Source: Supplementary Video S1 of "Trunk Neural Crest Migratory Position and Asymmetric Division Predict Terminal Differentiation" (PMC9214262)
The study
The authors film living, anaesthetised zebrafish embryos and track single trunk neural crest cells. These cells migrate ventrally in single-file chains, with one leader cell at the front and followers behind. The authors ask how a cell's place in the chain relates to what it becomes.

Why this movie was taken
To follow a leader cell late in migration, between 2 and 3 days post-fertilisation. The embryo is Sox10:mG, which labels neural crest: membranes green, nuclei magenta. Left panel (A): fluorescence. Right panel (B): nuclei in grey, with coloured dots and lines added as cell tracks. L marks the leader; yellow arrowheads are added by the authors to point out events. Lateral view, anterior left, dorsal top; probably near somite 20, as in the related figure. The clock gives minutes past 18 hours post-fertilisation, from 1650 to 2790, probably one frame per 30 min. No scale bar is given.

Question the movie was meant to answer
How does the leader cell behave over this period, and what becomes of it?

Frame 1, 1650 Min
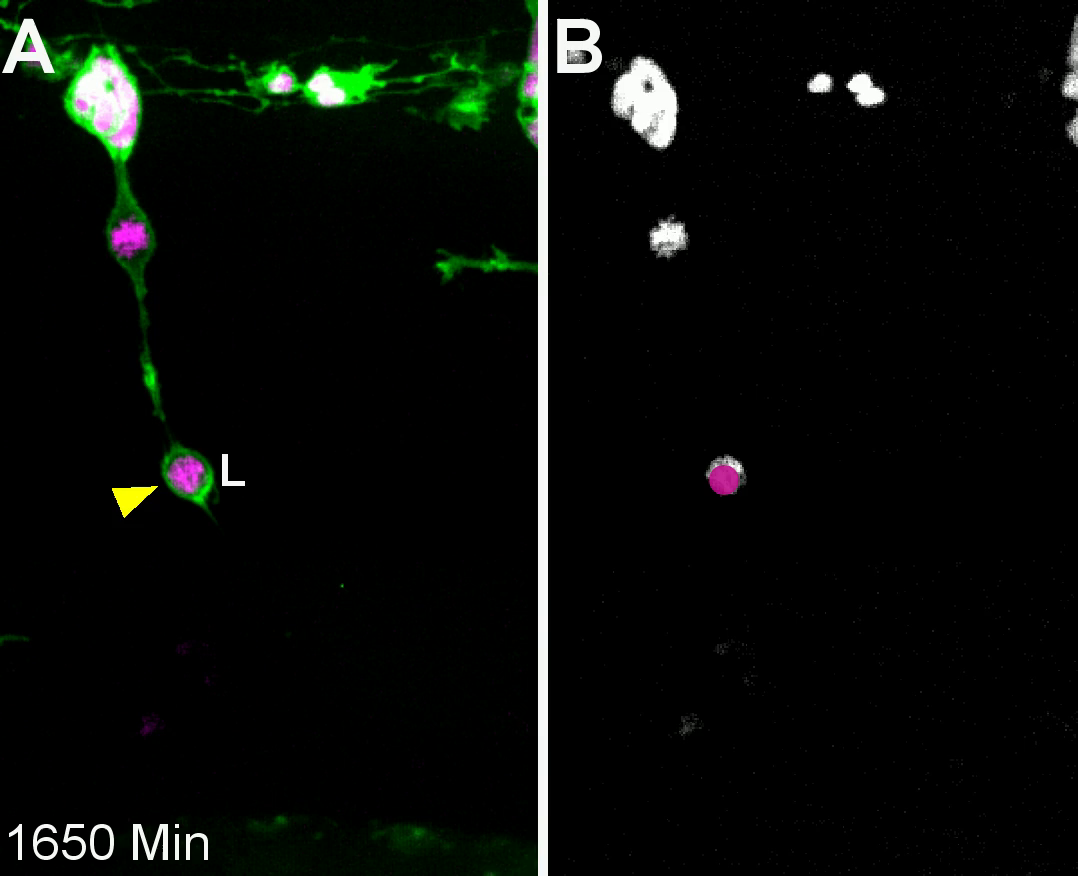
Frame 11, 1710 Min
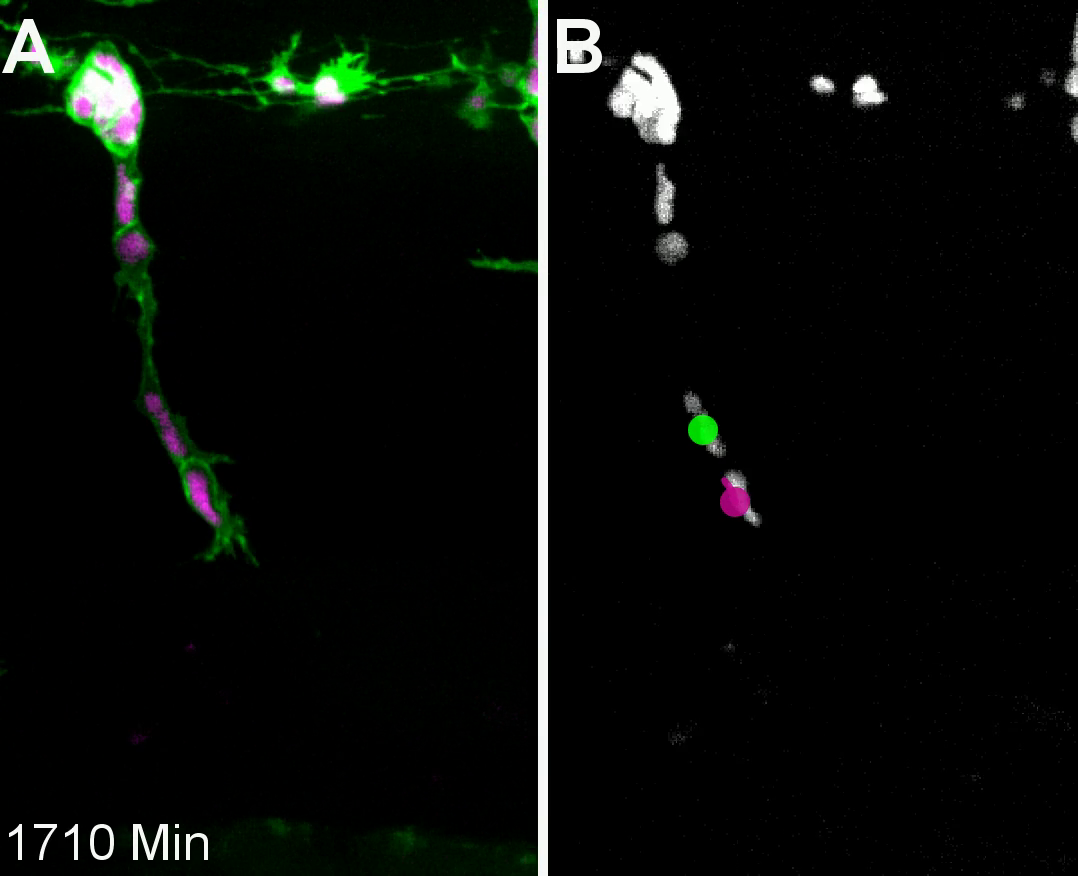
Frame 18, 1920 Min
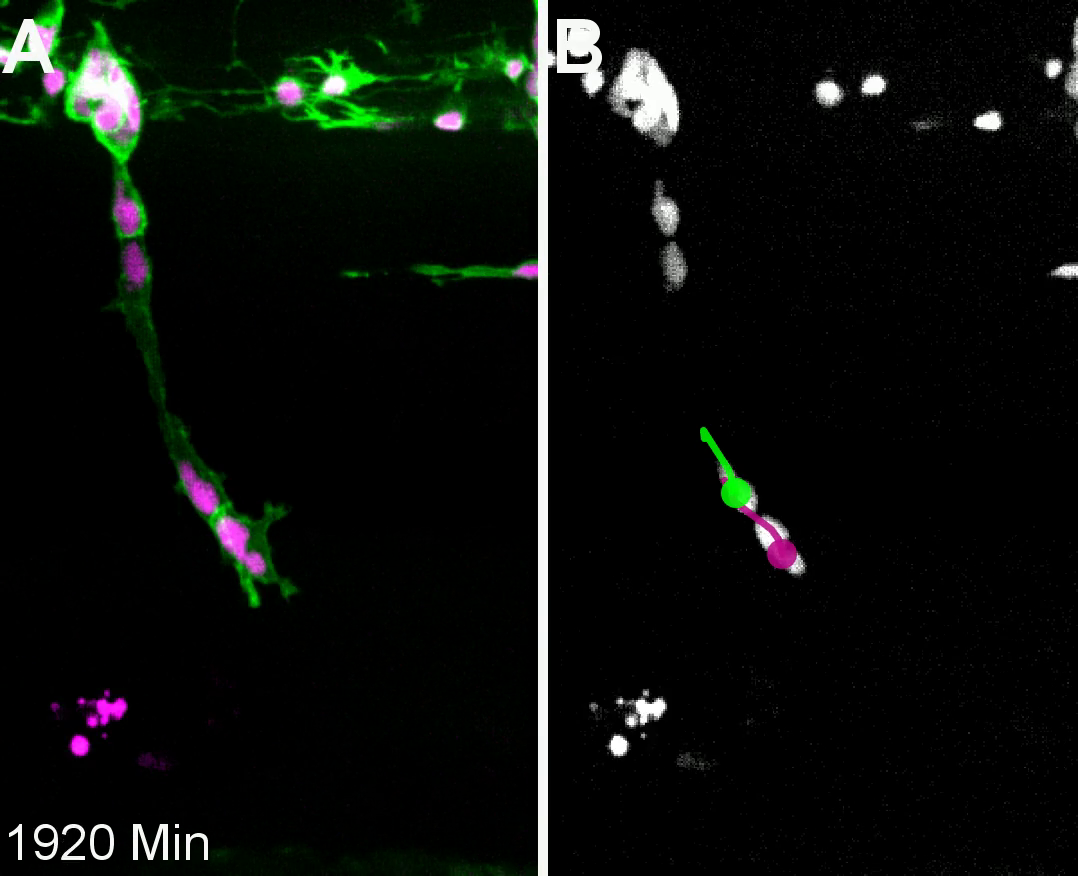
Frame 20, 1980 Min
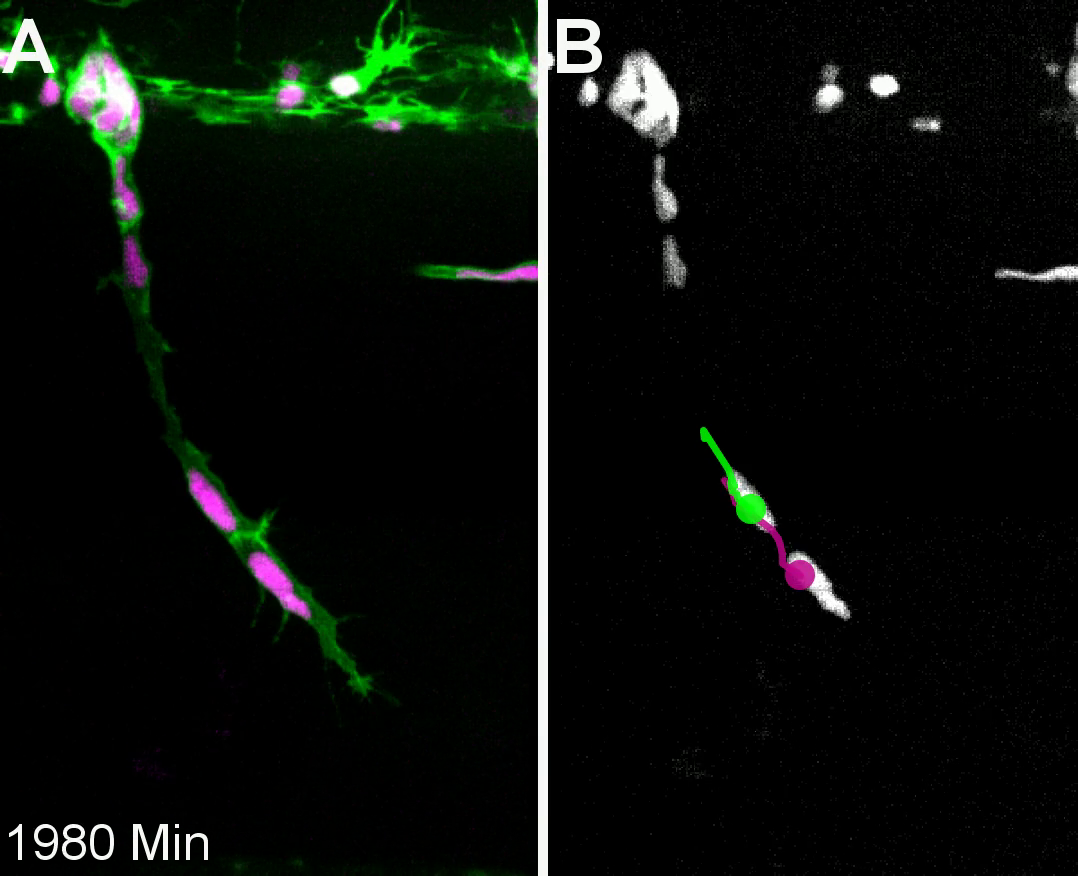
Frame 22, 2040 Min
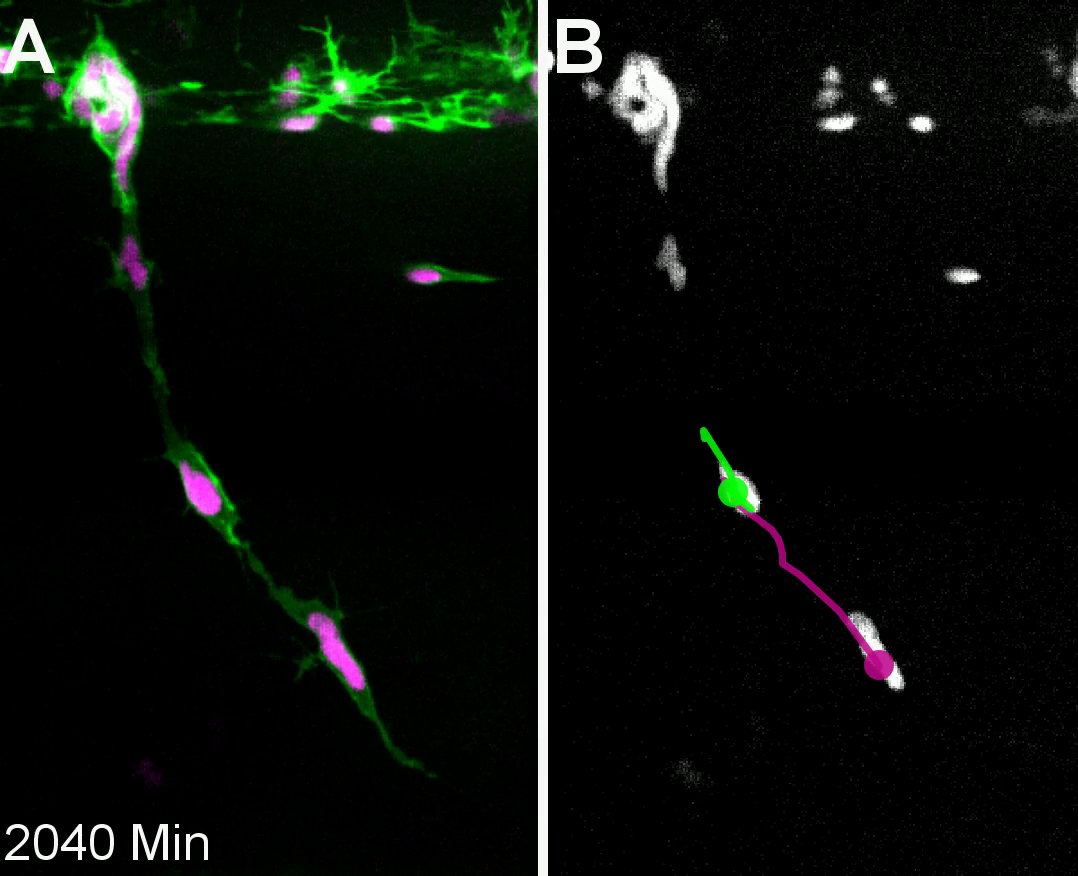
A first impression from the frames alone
Leader and follower divide together, then only the leader's lineage divides again. Seen: at 1650 min the leader and the follower are both rounded with ragged, condensed chromatin. Both have divided along the chain by 1680 min. LP then reaches metaphase at 2310 min and LD rounds at 2400 min, but the lower follower shows no plate or rounding through 2790 min, about 18.5 h after its birth. Its upper sister shows no division while it can be told apart. From a nearly shared start, cell cycling diverges by position or lineage. Inference: follower daughters may be slowing or leaving the cycle near the ganglion and nerve while leader descendants remain progenitors. One chain cannot separate this from chance, or from a mitosis missed between 30 min frames.

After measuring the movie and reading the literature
Leader's daughters divide again; neighbour's daughters were not seen to
In one zebrafish neural crest chain, the front cell and the cell behind it divided within the same half hour; both front-cell daughters (2 of 2) divided again 10.5 to 12.5 hours later, but neither daughter of the cell behind (0 of 2, one of them clearly followed) was seen to divide in 18.5 hours.

The claim concerns one chain and four cells. Both leader daughters (2 of 2) divide again; neither follower daughter (0 of 2) is seen to, and only the lower one is followed cleanly. The tests needed for cycle exit, a phase reporter and many chains, are not in this material.

The movie has 39 real time points, 30 minutes apart. At 1650 min the leader and the follower above it are both in mitosis; by 1680 each is two cells. LP is at metaphase at 2310 and LD is round at 2400, and each is two nuclei one frame later: cycles of 10.5-11 h and 12-12.5 h. The lower follower daughter shows no mitotic figure through 2790, 18.5 h after birth.

Several measurements complicate this. Its nucleus is not static: it enlarges 1.5-2.0 times, then shrinks, which a slow cycle could also give. It becomes two-lobed, and thresholding separates the lobes in the last three frames. No bright membrane lies between them, but older LP daughters also give weak membrane signals. The stronger control is Video 3, where a similarly lobed first-follower nucleus later rounds into a single mitotic figure. The upper sister merges with the ganglion edge, saturates, and is inseparable for about 5 h; its outline never rounds and its area is the same before and after.

The best reading is that the lower follower daughter has halted or greatly lengthened its cycle. The same laboratory measured 13.3 +/- 1.4 h for followers, equal to leaders, at earlier stages, but only in cells that completed two mitoses. Division of LP and LD in the same field argues against general imaging damage.

The cause is untested. LP divides although the paper assigns it to Schwann cells on the same nerve, and DRG-associated cells incorporate BrdU at 2 dpf, so nerve or ganglion position alone does not predict exit. Lineage, position and chance remain confounded.

None of the three other movies runs long enough to test the second division. The shared first division appears in Video 4A but not in Video 3, where F1 divides 300 min later.

All four figures were viewed. The paper shows the leader divisions but leaves this follower pair untracked. The nearest work is PMC9129880; what remains new is a second-generation difference in a single chain, best scored as a modest extension of known leader-follower cycle differences.

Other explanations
For the lower follower daughter:
1. Slow but still cycling (variation or long G1): about 28%. For: follower G1 is long and variable (7.4 +/- 2.7 h); its nucleus enlarged 1.5-2.0x; the film ends at 18.5 h. Against: the nucleus shrinks rather than grows late.
2. Missed mitosis between frames: about 7%. For: published M phase is only 0.5-0.6 h; two lobes at the end; the membrane test overlaps late LP daughters. Against: all four mitoses in the tracked chain were caught rounded or in metaphase, followed by two compact nuclei; the lobed F1 nucleus in Video 3 was single.
3. Photodamage, or signal loss with depth or bleaching: about 7%. For: integrated red falls from about 90-105 to 56-58 in the last three points. Against: signal was stable for most of the film and neighbours divide.

For the upper follower daughter:
4. Divided unseen inside the ganglion: about 15%. For: saturation, and not separable at about 2040-2370. Against: persistent elongated outline and the same area before and after. It would end 'only the leader lineage' but not the result for the lower cell.

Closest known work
Nearest: PMC9129880 (opened; relevant passages read). Same laboratory and same chains, at about 16-30 hpf. Leaders have short G1 and long S, followers the reverse; total cycle is equal (13.6 and 13.3 h); leaders and followers are said to progress asynchronously. Same: cycle behaviour differs by chain position. Left as new: a later generation (45-64 hpf), in which sister pairs born together differ in whether they divide again, in one chain.

PMC9214262 (source, opened): fate by chain position; LD keeps dividing. Differs: no cycle timing of follower daughters.

PMC3438120 (opened by keyword): BrdU at 2 dpf, examined at 5 dpf, labels about 2 mainly non-neuronal cells per DRG. It speaks against a general stop near the ganglion. Fixed populations, no lineage.

PMC9434083 (opened by keyword): mouse atlas with cycling progenitors; no matching live result.

PMC6392274 (not opened; abstract opening only): dormant neural-crest-derived pigment stem cells. A lead, not a test.

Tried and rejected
- Two-lobed follower nucleus as a hidden division: not favoured, mainly from the Video 3 F1 control. Membrane profiles agree but overlap late LP daughters.
- 'The nucleus does not grow' as evidence of G0: withdrawn. It grows 1.5-2.0x, then shrinks.
- Histone-mCherry total as DNA content: rejected, because of saturation and an upper sister that brightens without dividing.
- Half-maximum areas for the lower follower at 2280, 2460, 2520 and 2730-2790: discarded, as they captured one lobe. Fixed-threshold areas depend on brightness, so ratios are approximate.
- Repeated frames as extra time: excluded.
- Other movies as replicates of the second division: too short.

